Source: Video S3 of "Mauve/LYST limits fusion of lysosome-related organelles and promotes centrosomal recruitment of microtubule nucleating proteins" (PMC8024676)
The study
LYST is mutated in Chediak-Higashi syndrome. The authors study embryos laid by mauve mutant females, looking at lysosome-related organelles (yolk granules) and at the mitotic apparatus in the early syncytial embryo, where nuclei divide in a shared cytoplasm.

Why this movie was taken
It is probably the wild-type control for the mutant movies. A living, hand-dechorionated embryo under Voltalef oil carries Ub-Tubulin-RFP (red, microtubules) and Ub-Fzr-GFP (green, nuclei and centrosomes). Single panel at the cortex, spinning disk confocal, one image every 2 min, deconvolved with Huygens. The printed clock is hh:mm, from 00:00 to 01:02. No scale bar in the frames.

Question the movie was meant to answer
How do nuclei, centrosomes and microtubules at the embryo's cortex behave over time during the nuclear division cycles, including their number, spacing and relative timing across the field?

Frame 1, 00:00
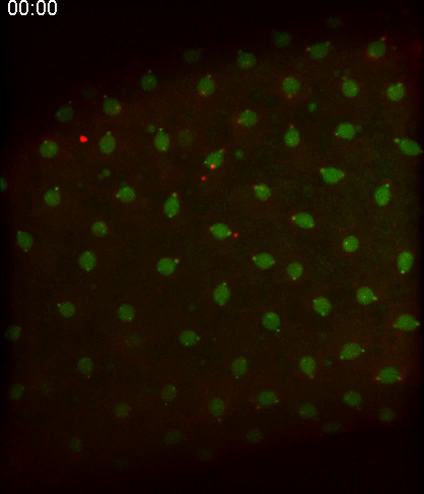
The early Drosophila embryo is a syncytium: its nuclei share one cytoplasm and divide nearly in step, with rapid alternation of S phase and mitosis, no gap phases, and no cytokinesis. Maternal stores drive these cycles. From about cycle 10, nuclei populate the cortex, each tethered to a centrosome pair whose microtubules space it from its neighbours and later build its spindle. Tubulin-RFP reports microtubules. Fzr-GFP, a tagged APC/C activator (Cdh1), marks nuclei and centrosomes, so its nuclear signal also shows whether the envelope still retains it. It serves here as a marker, because endogenous Fzr is not detected this early (PMC5007356). The movie tests whether centrosomes, spindles and nuclear number stay coordinated across successive cycles, probably as the wild-type reference for mauve.

The nuclei are now in late interphase or early prophase. Fzr-GFP fills compact nuclei with sharp borders, so their envelopes appear intact, and no spindles have formed. Many nuclei carry two centrosomes at opposite ends and are drawn into lemon shapes, suggesting that the centrosomes have separated and may be pulling on or indenting the envelope. Tubulin is only weakly concentrated around them. The wide, fairly even spacing suggests an early cortical cycle, probably 10 or 11. Faint small Fzr-positive bodies between the nuclei may be deeper yolk nuclei; the isolated bright tubulin spots are of uncertain identity.

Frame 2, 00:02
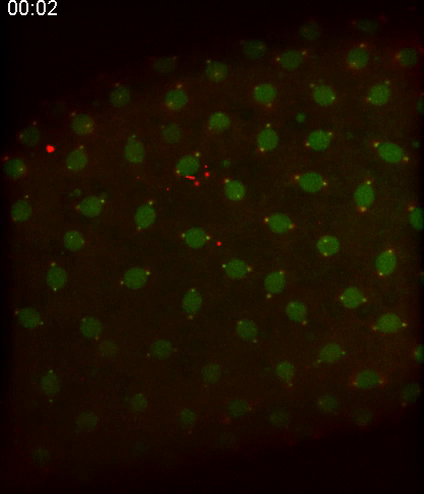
The nuclei are swelling towards mitosis while their centrosomes finish taking up opposite poles. Nuclear diameter has grown by roughly a quarter to a third in two minutes, probably because active nuclear import is still enlarging them as DNA replicates. Fzr-GFP still fills them up to a sharp border, so the envelopes remain largely intact. Its slightly paler nuclear signal may reflect dilution in a larger volume, although bleaching or a focus change could contribute.

More nuclei now show both centrosomes, roughly opposite each other and more distinct from the envelope, and many of the pointed ends have rounded out. Slightly stronger tubulin at these poles suggests early centrosome maturation, when recruited pericentriolar material nucleates more microtubules, but no spindles have formed. The same stage across the field fits a shared cell-cycle clock. Continued swelling makes late interphase more likely than prophase at the start; the nuclei are now probably approaching or entering prophase.

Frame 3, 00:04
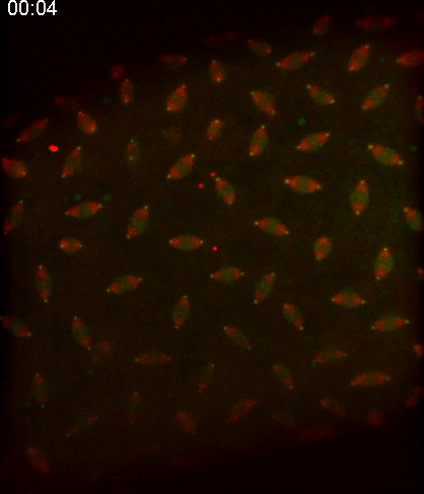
The nuclei have entered mitosis together and each has built one bipolar spindle within two minutes. Nuclear Fzr-GFP has largely dispersed, leaving a faint residue mid-spindle, so the envelope no longer retains it. In syncytial fly embryos, the envelope opens first near the poles, letting tubulin in while membrane remnants surround the spindle; that probably happened here between frames. Tubulin is now dense in two polar halves and weaker at the equator, where chromosomes presumably gather. With no sign of splitting into two daughter sets, this fits prometaphase to metaphase, though unlabelled chromosomes leave the exact stage open.

The spindles largely keep the axes set by the separated centrosomes, with poles only slightly farther apart. Fzr stays at these poles, so its centrosomal pool does not depend on an intact nucleus. The small bodies between spindles that still hold Fzr are apparently not joining this mitosis, supporting their identification as yolk nuclei.

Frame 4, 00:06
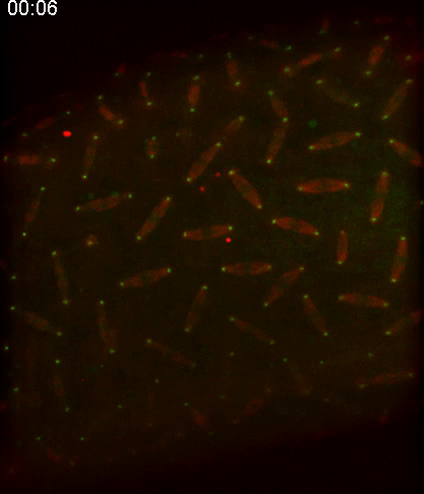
The spindles have passed into anaphase, probably anaphase B, when the spindle itself lengthens and carries the chromosome sets apart. Well-resolved spindles have stretched by roughly 40–50% in two minutes and become narrower, far more than their poles moved between prophase and spindle assembly. Tubulin has thinned at the polar halves and now runs more evenly through the middle, as expected if antiparallel microtubules slide apart. In fly embryos, kinesin-5 drives this sliding once cyclin B loss suppresses depolymerisation at the poles. The chromosomes are unlabelled, and no daughter nuclei have yet re-formed.

Fzr-GFP has largely left mid-spindle but is brighter at the centrosomes. This may be recruitment as CDK1 activity falls, which favours Fzr binding to APC/C, though focus could contribute. Some centrosomes sit slightly beyond the dense spindle tubulin. Lengthening also brings poles of neighbouring spindles close together, without clear fusion. Nearly all spindles elongate together, so anaphase entry remains synchronous at this sampling.

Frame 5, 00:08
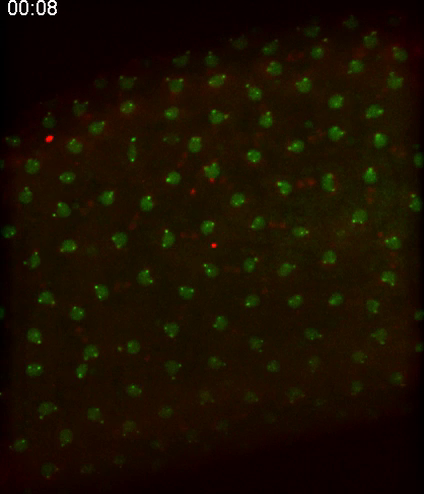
The embryo has completed mitotic exit, turning most spindles into two daughter nuclei within two minutes and roughly doubling the cortical nuclei. Fzr-GFP fills compact, sharp-edged nuclei again, so their envelopes have probably resealed and resumed import. CDK1 activity must have fallen enough to permit this. The spindles have largely disassembled, leaving faint tubulin remnants midway between sister nuclei, consistent with residual midzone bundles; no cytokinesis is expected here.

Most daughters already carry two closely spaced Fzr-positive centrosomes, whereas each spindle pole showed one. The inherited centriole pairs have apparently disengaged and begun separating, as fly embryos normally do around telophase, preparing the next bipolar spindle early.

One unusually short spindle toward the upper left apparently became a narrow Fzr-positive body with centrosomes at opposite ends, rather than two distinct nuclei. It may be delayed or failing to segregate chromosomes. Tilt or depth could instead hide a second nucleus: another short spindle farther left, seen almost end-on at 00:06, left one clear daughter at the surface and probably a sister beneath. The upper-left spindle, however, showed both poles and did not lengthen, which favours failure. Elsewhere exit remains closely synchronous.

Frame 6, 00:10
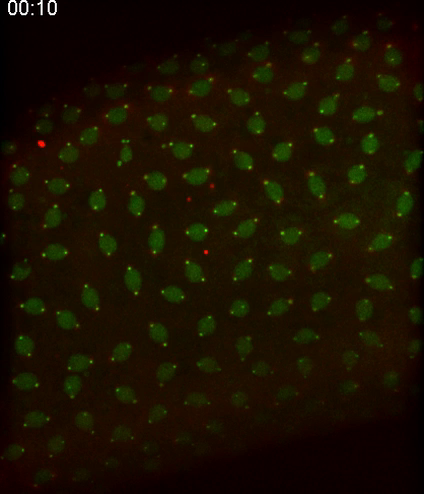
The daughter nuclei are now in a fast interphase, growing while their centrosomes move apart to set the next spindle axis. Nuclear Fzr-GFP fills larger areas with smooth, sharp borders; diameters are up by about 40%, as expected from import through resealed envelopes while DNA replication probably runs. In most nuclei the two centrosomes, adjacent at 00:08, now sit nearly opposite and draw the envelope into a lemon shape. In fly embryos, dynein and cortical actomyosin help drive this separation. Midzone tubulin has gone, leaving small tubulin foci at the centrosomes.

This stage closely resembles 00:00, which was therefore probably interphase. One full cycle takes about 10 minutes, fitting cycle 10 or 11.

The abnormal body remains a single small nucleus, but now has what look like paired centrosomes at each end. Its centrosomes have thus split despite the probable failure of nuclear division, although each new pair is still close together while neighbouring pairs have moved to opposite sides. With four centrosomes, its next spindle could be multipolar.

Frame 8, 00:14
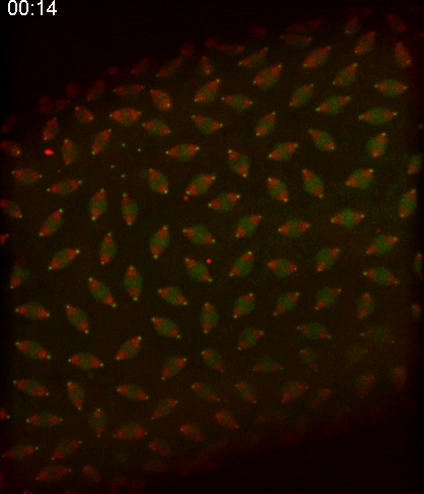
The embryo has entered its next mitosis on schedule. Nuclei swelled and rounded through 00:12 with Fzr-GFP still inside, then within the next two minutes lost most of it, and each built a bipolar spindle between its separated centrosomes. Tubulin is dense in both polar halves, with residual Fzr at mid-spindle, again fitting prometaphase to metaphase. Spindle assembly recurs 10 minutes after 00:04, confirming the cycle length.

The abnormal nucleus has instead parted from its centrosomes. At 00:12 four separate centrosomes remained at its site, while a faint, elongated Fzr body, probably the detached nucleus, lay beside a neighbour; by 00:14 it is almost gone. Sinking from the cortex ("nuclear fallout") is likely, though envelope breakdown would also erase its Fzr signal. The orphan centrosomes show little tubulin and build no spindle, contrary to my multipolar prediction. In other fly embryos, Chk2 inactivates centrosomes of damaged nuclei and releases those nuclei inward; lack of nearby chromatin could also explain the missing spindle.

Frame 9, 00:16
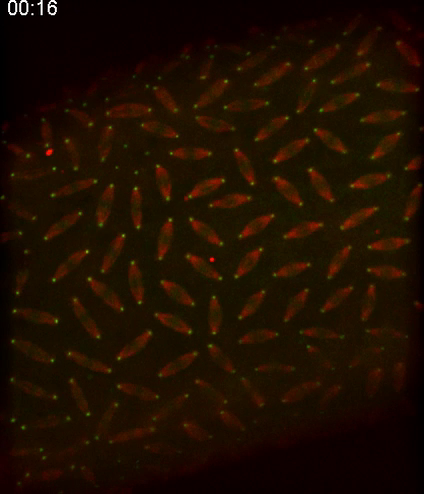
The spindles have moved into anaphase, and most are now elongating. Central spindles have lengthened by about 30% in two minutes and narrowed. Tubulin, previously packed at the poles, now extends through the middle around a paler core, which could be where the unlabelled chromosomes lie. This is less stretch than at 00:06, so the centre is probably in early anaphase B. Some spindles toward the left and lower-left edges are longer, with fainter tubulin, suggesting a slight lead there. Mitotic waves often cross fly embryos as CDK1 activity spreads, although surface curvature could mimic this.

Fzr-GFP has almost left mid-spindle and again brightens at the centrosomes. Its recurrence at the same stage makes cell-cycle-regulated recruitment more likely than a focus change.

The four orphan centrosomes remain without a spindle or clear tubulin, spread slightly apart in a nucleus-free gap. They keep Fzr, so its centrosomal binding does not require strong microtubule nucleation. No nucleus has returned, supporting fallout.

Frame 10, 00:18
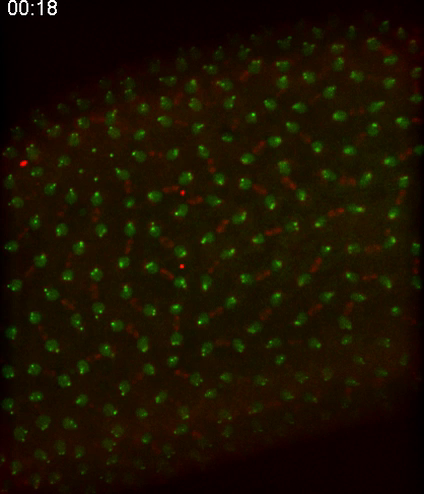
The embryo has completed a second mitotic exit, turning nearly every spindle into two daughter nuclei and again roughly doubling the cortical population. Fzr-GFP refills compact, sharp-edged nuclei, so their envelopes have probably re-formed and resumed import as CDK1 activity fell. This comes 10 minutes after the same stage at 00:08, so the cycle has not visibly slowed.

The spindles have lost their polar tubulin but keep short bars midway between sisters, many with a paler centre. These are probably midzone bundles whose antiparallel overlaps outlast the rest. They are fainter or missing toward the left, supporting a slight lead there. On the outer side of many daughters, two close Fzr spots show that each pole's centrosomes are separating.

The four orphan centrosomes still have no nucleus and remain four single spots. They may have failed to split with their neighbours, although unresolved pairs are possible. No new division failure is clear among the central nuclei.

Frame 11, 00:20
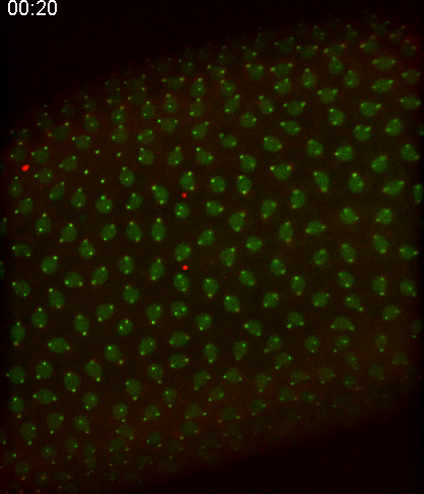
The daughter nuclei are in another short interphase, growing while each separates its two centrosomes for the next spindle. Nuclear Fzr-GFP fills areas about 40% wider than at 00:18, more evenly and with sharp borders, consistent with continued import during probable S phase. Centrosomes that were nearly touching now sit a quarter-turn to fully opposite around the nucleus, so separation is well advanced but not equally complete everywhere. Midzone tubulin has disassembled within two minutes, and sister nuclei are now spaced about as evenly as their neighbours, probably through repositioning by astral microtubules and actomyosin. Nuclear growth matches 00:10, but centrosome separation is less advanced: the pairs lie slightly less than a nuclear diameter apart, against slightly more then. This could be an early sign of a slowing cycle.

The four orphan centrosomes remain four single spots, now that any split like their neighbours' should be resolvable. Separation, and perhaps centriole disengagement, has thus been delayed or has failed. In aphidicolin-treated fly embryos, centrosomes keep replicating without nuclear division, so lacking a nucleus may not fully explain this. No neighbouring nucleus has filled their gap.

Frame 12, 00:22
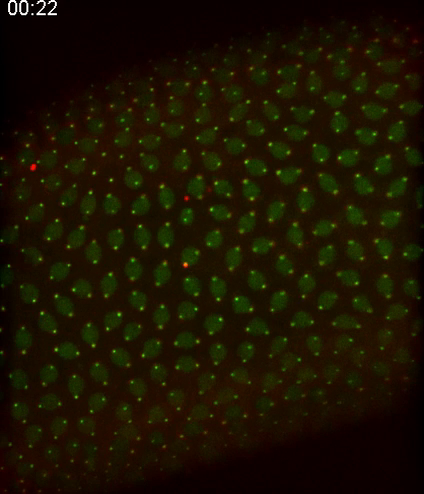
The nuclei are approaching mitosis, swelling while their centrosomes finish moving to opposite poles. Most have widened by about 15% since 00:20, and Fzr-GFP fills them more faintly but to a sharp border, fitting continued import into largely intact envelopes, with dilution of the tagged protein. Tubulin is slightly stronger around many centrosomes, suggesting early maturation, but no spindles have formed. The nuclei resemble those at 00:02 and 00:12, although only the time of spindle assembly can show whether the cycle is still as short.

One central nucleus has not kept up: it remains small, narrow and brighter in Fzr while its neighbours enlarge. It may have impaired import, an abnormal DNA content or delayed replication, though depth could reduce its apparent size. Below it, the apparently tubulin-rich pole of another nucleus is probably a pre-existing isolated tubulin spot overlapping its centrosome, not early spindle assembly.

The four orphan centrosomes still appear single, supporting delayed or failed separation. They nevertheless hold as much tubulin at their cores as neighbouring centrosomes do, so they have not lost all microtubule-organising capacity.

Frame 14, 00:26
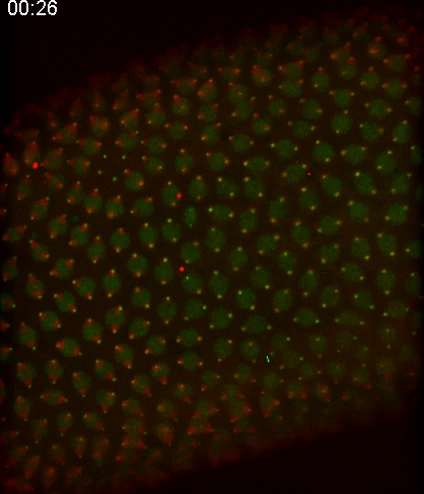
The embryo is entering mitosis later than before and as a clear gradient. Spindles had assembled by 00:04 and 00:14, but at 00:24 the nuclei were still enlarging; at 00:26 they are only starting. This cycle therefore takes over 12 minutes, fitting probable cycle 12. In other fly embryos, interphases lengthen from cycle 11 onward through DNA-checkpoint activation and Chk1, which restrains CDK1 (PMC8228447).

Nuclei at the left lead, while those toward the centre and right keep rounded, Fzr-filled nuclei with only small tubulin foci. This supports a CDK1 wave, although spindles along the curved edges could reflect focal depth. In leading nuclei, tubulin cones press into both poles while Fzr remains between them, consistent with envelopes opening at the poles first.

The small nucleus remains narrow and lacks tubulin caps. The four orphan centrosomes keep Fzr and a small tubulin core but build no halo while tubulin spreads widely around their neighbours. They thus seem able to hold some microtubules in interphase but fail to mature for mitosis, through inactivation or the lack of a nucleus.

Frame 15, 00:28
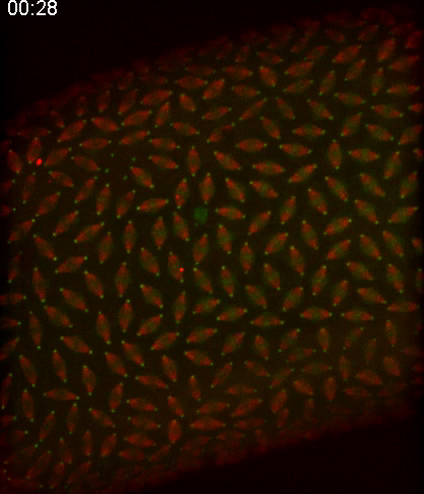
Nearly every nucleus now has a bipolar spindle, including those that had only small polar tubulin foci at 00:26. Tubulin fills both halves, with no clear anaphase stretch, fitting prometaphase to metaphase. The timing gradient persists inside similar-looking spindles: mid-spindle Fzr-GFP is about twice as strong toward the right, where nuclei opened last, as toward the left. The CDK1 wave probably crosses the field in about two minutes. Spindle assembly comes about 14 minutes after 00:14, confirming the slower cycle.

The small central nucleus has rounded up but still holds Fzr within a compact outline and has no spindle, while surrounded by mitotic neighbours. Shared cytoplasm therefore does not force every nucleus in at once. Incomplete replication or DNA damage, acting through a local Chk1/Chk2 checkpoint, could block it. Its centrosomal spots are faint and lack tubulin, which suggests centrosome inactivation and possible later fallout.

The four orphan centrosomes have lost most of the tubulin they held in interphase and nucleate no visible asters, even at peak spindle assembly.

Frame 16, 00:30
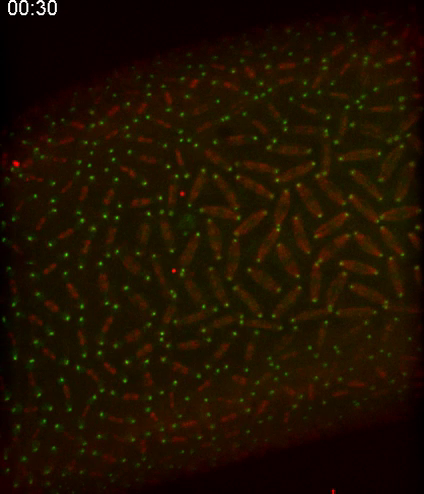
The embryo is leaving mitosis as a wave, its timing differences now exposed by fast anaphase. Spindles in the lagging centre-right have stretched by about 40% in two minutes, with tubulin still reaching toward their poles, fitting anaphase B. Those toward the left and along the upper and lower flanks have already lost polar tubulin, keeping short midzone bars far from their centrosomes, as in late anaphase or telophase. The wave is therefore not simply left to right.

Fzr-GFP is brighter at centrosomes in the advanced regions than in the lagging ones, supporting recruitment tied to falling CDK1 activity. In fly neuroblasts, centrosomal GFP-Fzr likewise falls to a minimum at metaphase and returns after anaphase (PMC5007356). Few nuclei have clearly refilled with Fzr.

The blocked central nucleus has become faint and diffuse without a spindle. Late envelope opening or sinking could explain this. Four spots that cannot be assigned to any midzone bar are probably the orphan centrosomes. Their Fzr has brightened about as much as that of the neighbouring poles, so this recruitment probably follows the shared cytoplasm and needs neither a nucleus nor a spindle.

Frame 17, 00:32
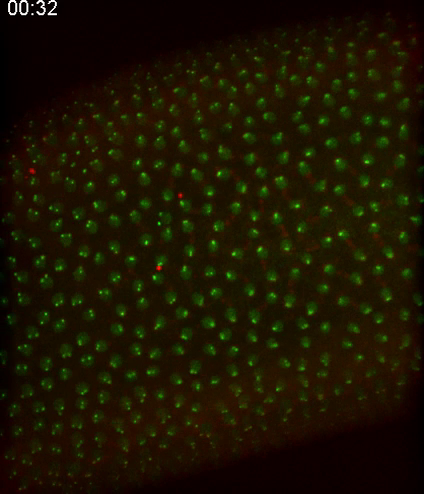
The embryo has finished this mitosis, and the nuclei are starting what is probably cycle 13 interphase. Compact, Fzr-filled nuclei, roughly twice as many as before, have replaced the spindles nearly everywhere, so their envelopes have probably resealed and resumed import as CDK1 activity fell. Even the lagging centre-right spindles went from anaphase B to paired daughters within two minutes. Mitotic exit comes 14 minutes after 00:18, as spindle assembly did, so the extra time went mainly into interphase and entry.

The wave persists. Centre-right nuclei are small and bright, many still joined to their sisters by faint midzone tubulin, with centrosomes fused or barely resolved on their outer sides. Toward the left, midzones have mostly gone, nuclei look slightly larger and paler, and centrosome pairs are clearly separated.

The four orphan centrosomes reappear as a nucleus-free group in the same arrangement, and two of them are now close doublets. Centrosomes without a nucleus can therefore still split, although these did so one mitotic exit later than their neighbours and the other two remain single. Near the blocked nucleus's former site, a dim Fzr body lies beside isolated bright spots. These could be its remains and detached centrosomes, but two-minute sampling cannot confirm this.

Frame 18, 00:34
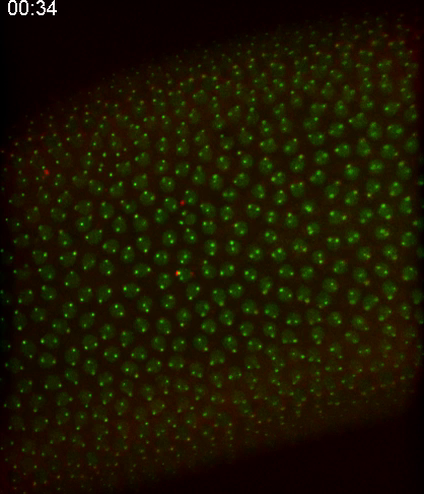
The nuclei have moved into what is probably cycle 13 interphase, growing while their centrosomes separate. In the late centre-right region, nuclei have widened by about a fifth in two minutes and Fzr-GFP fills them more evenly, as expected from import through resealed envelopes with DNA replication probably under way. Centrosomes that were fused or barely resolved there are now distinct pairs, many still less than halfway around the nucleus. Toward the left, more pairs are nearly opposite, so the mitotic wave carries over into interphase. Midzone tubulin has disassembled. Sister nuclei have spread into fairly even spacing, probably through astral microtubules and actomyosin, and the left array has shifted toward the centre by more than one nuclear spacing, while centre-right nuclei moved about half as far. In other fly embryos, nuclei also move collectively after anaphase (PMC3813724).

Near the blocked nucleus's former site, a small, dim Fzr body persists with bright spots beside it rather than on its envelope. This strengthens the case for a defective nucleus detached from its centrosomes, though its identity remains uncertain. Toward the upper left, the two orphan doublets have moved apart, making six nucleus-free centrosomes from four.

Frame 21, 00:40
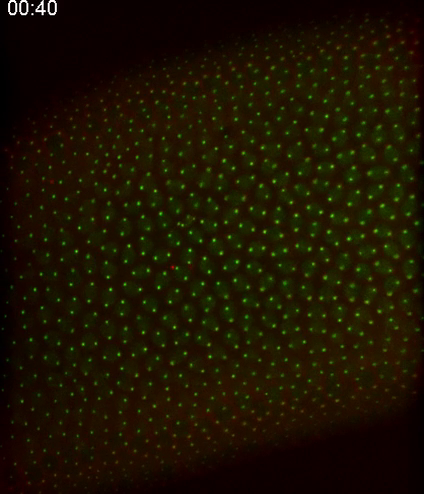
The nuclei are in a longer interphase, with centrosome positioning finished well before mitosis. In the late centre-right region, most pairs reached nearly opposite sides by 00:36; since then they have moved only about 10% farther apart and the nuclei have hardly widened. No spindles have formed eight minutes after mitotic exit, whereas leading nuclei were already being invaded by tubulin at the equivalent point (00:26). This further slowing fits cycle 13, in which slower replication and Chk1 are known to delay CDK1 activation (PMC8228447).

Nuclear Fzr-GFP has faded gradually but remains within visible outlines, most clearly toward the right, so envelopes there are probably intact. Swelling is too slight to explain the fading. Nuclei lying below the focal plane could contribute, especially toward the left, where mostly centrosomes remain visible, as could bleaching or less retention in the nucleus.

The suspected defective nucleus has become a faint, irregular body among several small Fzr spots, unlike its paired neighbours. This supports continuing breakdown or inward loss, and the spots could be detached centrosomes or fragments. The six orphan centrosomes keep their places as single spots.

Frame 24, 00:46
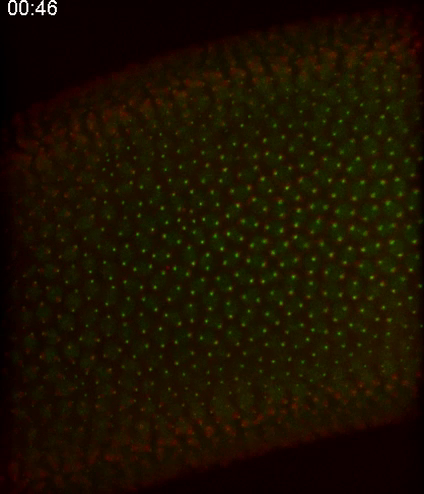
The embryo is approaching its next mitosis, again led by the flanks and left side. After little change through 00:42, centrosomes matured: by 00:46 tubulin halos surround most central centrosomes, while nuclei have become broader, rounder and paler in Fzr but remain outlined, fitting late interphase to prophase. Along both flanks, dense tubulin patches suggest spindles assembling, and nuclei toward the left have tubulin near their ends. These regions also led at 00:30, supporting a repeated CDK1 wave. A deeper focal plane, suggested by left nuclei becoming visible again, may exaggerate the flank signal. Entry comes about 14 minutes after the 00:32 exit, versus about 8 minutes last time, as expected for cycle 13.

Centrosomal Fzr has dimmed, possibly because rising CDK1 activity weakens its recruitment, although focus or bleaching could contribute.

The suspected defective nucleus is no longer distinct; only scattered spots remain, consistent with inward loss. The six orphan centrosomes can still be followed toward the upper left and carry no tubulin halo while neighbouring centrosomes mature. This is the second mitotic entry at which they fail to do so, although they had split since the first.

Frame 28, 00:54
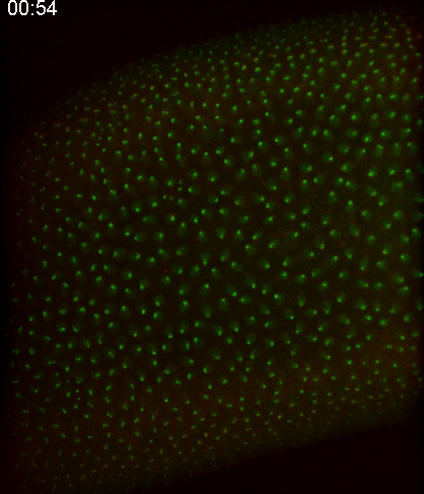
The embryo has completed probable mitosis 13 as a broad wave. The left and flanks had spindles while centre-right nuclei still held Fzr between polar tubulin caps. When those central nuclei reached metaphase, the leading regions had already lost most of their spindle tubulin. The centre entered anaphase about two minutes later, and daughter nuclei now occupy the whole field. This lag of roughly 2–4 minutes confirms the flank lead suspected at 00:46 and suggests a slower CDK1 wave, as Chk1 activity produces in other fly embryos.

Centrosomal Fzr was bright in exiting regions and dim at neighbouring metaphase spindles in the same frame, so recruitment follows local mitotic state rather than bleaching.

Most central daughters carry one bright Fzr spot, probably an unresolved centrosome pair, beside a faintly refilling nucleus; close doublets on the flanks fit their lead. Exit comes 22 minutes after 00:32, versus 14 and 10 before, so the embryo is probably starting the long cycle 14 interphase, when cellularisation normally begins.

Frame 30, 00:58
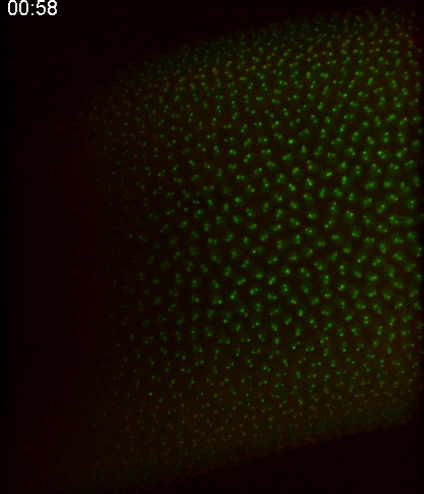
The embryo is settling into its post-mitosis-13 interphase, and the centrosomes are separating more slowly than before. In the central nuclei, the single Fzr spot of 00:54 lengthened, then became a clear doublet by 00:58, supporting the earlier reading of an unresolved centrosome pair. Four minutes after exit, most pairs are still close together on one side of the nucleus, whereas two minutes sufficed to reach nearly opposite sides at 00:10. This fits the gradual lengthening of the cycle and probable cycle 14. Nuclei hold only a faint Fzr haze, and tubulin shows no spindles or strong asters.

Central nuclei have also become more closely packed without a new division, by roughly 30% in the centre-right. The nuclear array has converged there: both flanks moved inward by more than one nuclear spacing and the left moved rightward by about one, while centre-right nuclei stayed in place. In other fly embryos, nuclei move collectively after anaphase (PMC3813724); contraction of the cortex could also contribute. Nuclei toward the left additionally fade from view, probably because that cortex is leaving the focal plane, so the fading does not show nuclear loss.

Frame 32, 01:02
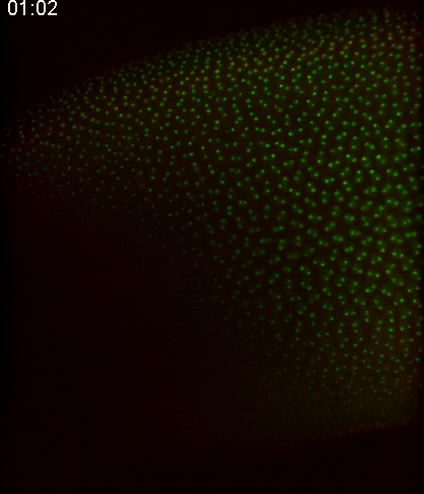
The embryo remains in its post-mitosis-13 interphase, with centrosomes still separating and no sign of another division. In the centre-right region, the close Fzr doublets of 00:58 have moved apart by about another third, with faint nuclear Fzr around or between them. Eight minutes after exit, many pairs are still not clearly opposite, compared with about two minutes at 00:10. This gradual separation and the absence of spindles or strong asters support cycle 14, in which the centrosome pair normally sits above each nucleus and organises the microtubules used in cellularisation. No furrows can be judged here, because membranes are unlabelled.

The convergence of the array has slowed to a near stop, and no return movement is visible. Nuclei have vanished across the lower left, while nuclei of the upper flank have come into view farther left without comparable sideways movement. A change in the height of the cortex, by local retraction or tilting, therefore explains this loss of view better than migration does; nuclear loss is not indicated.

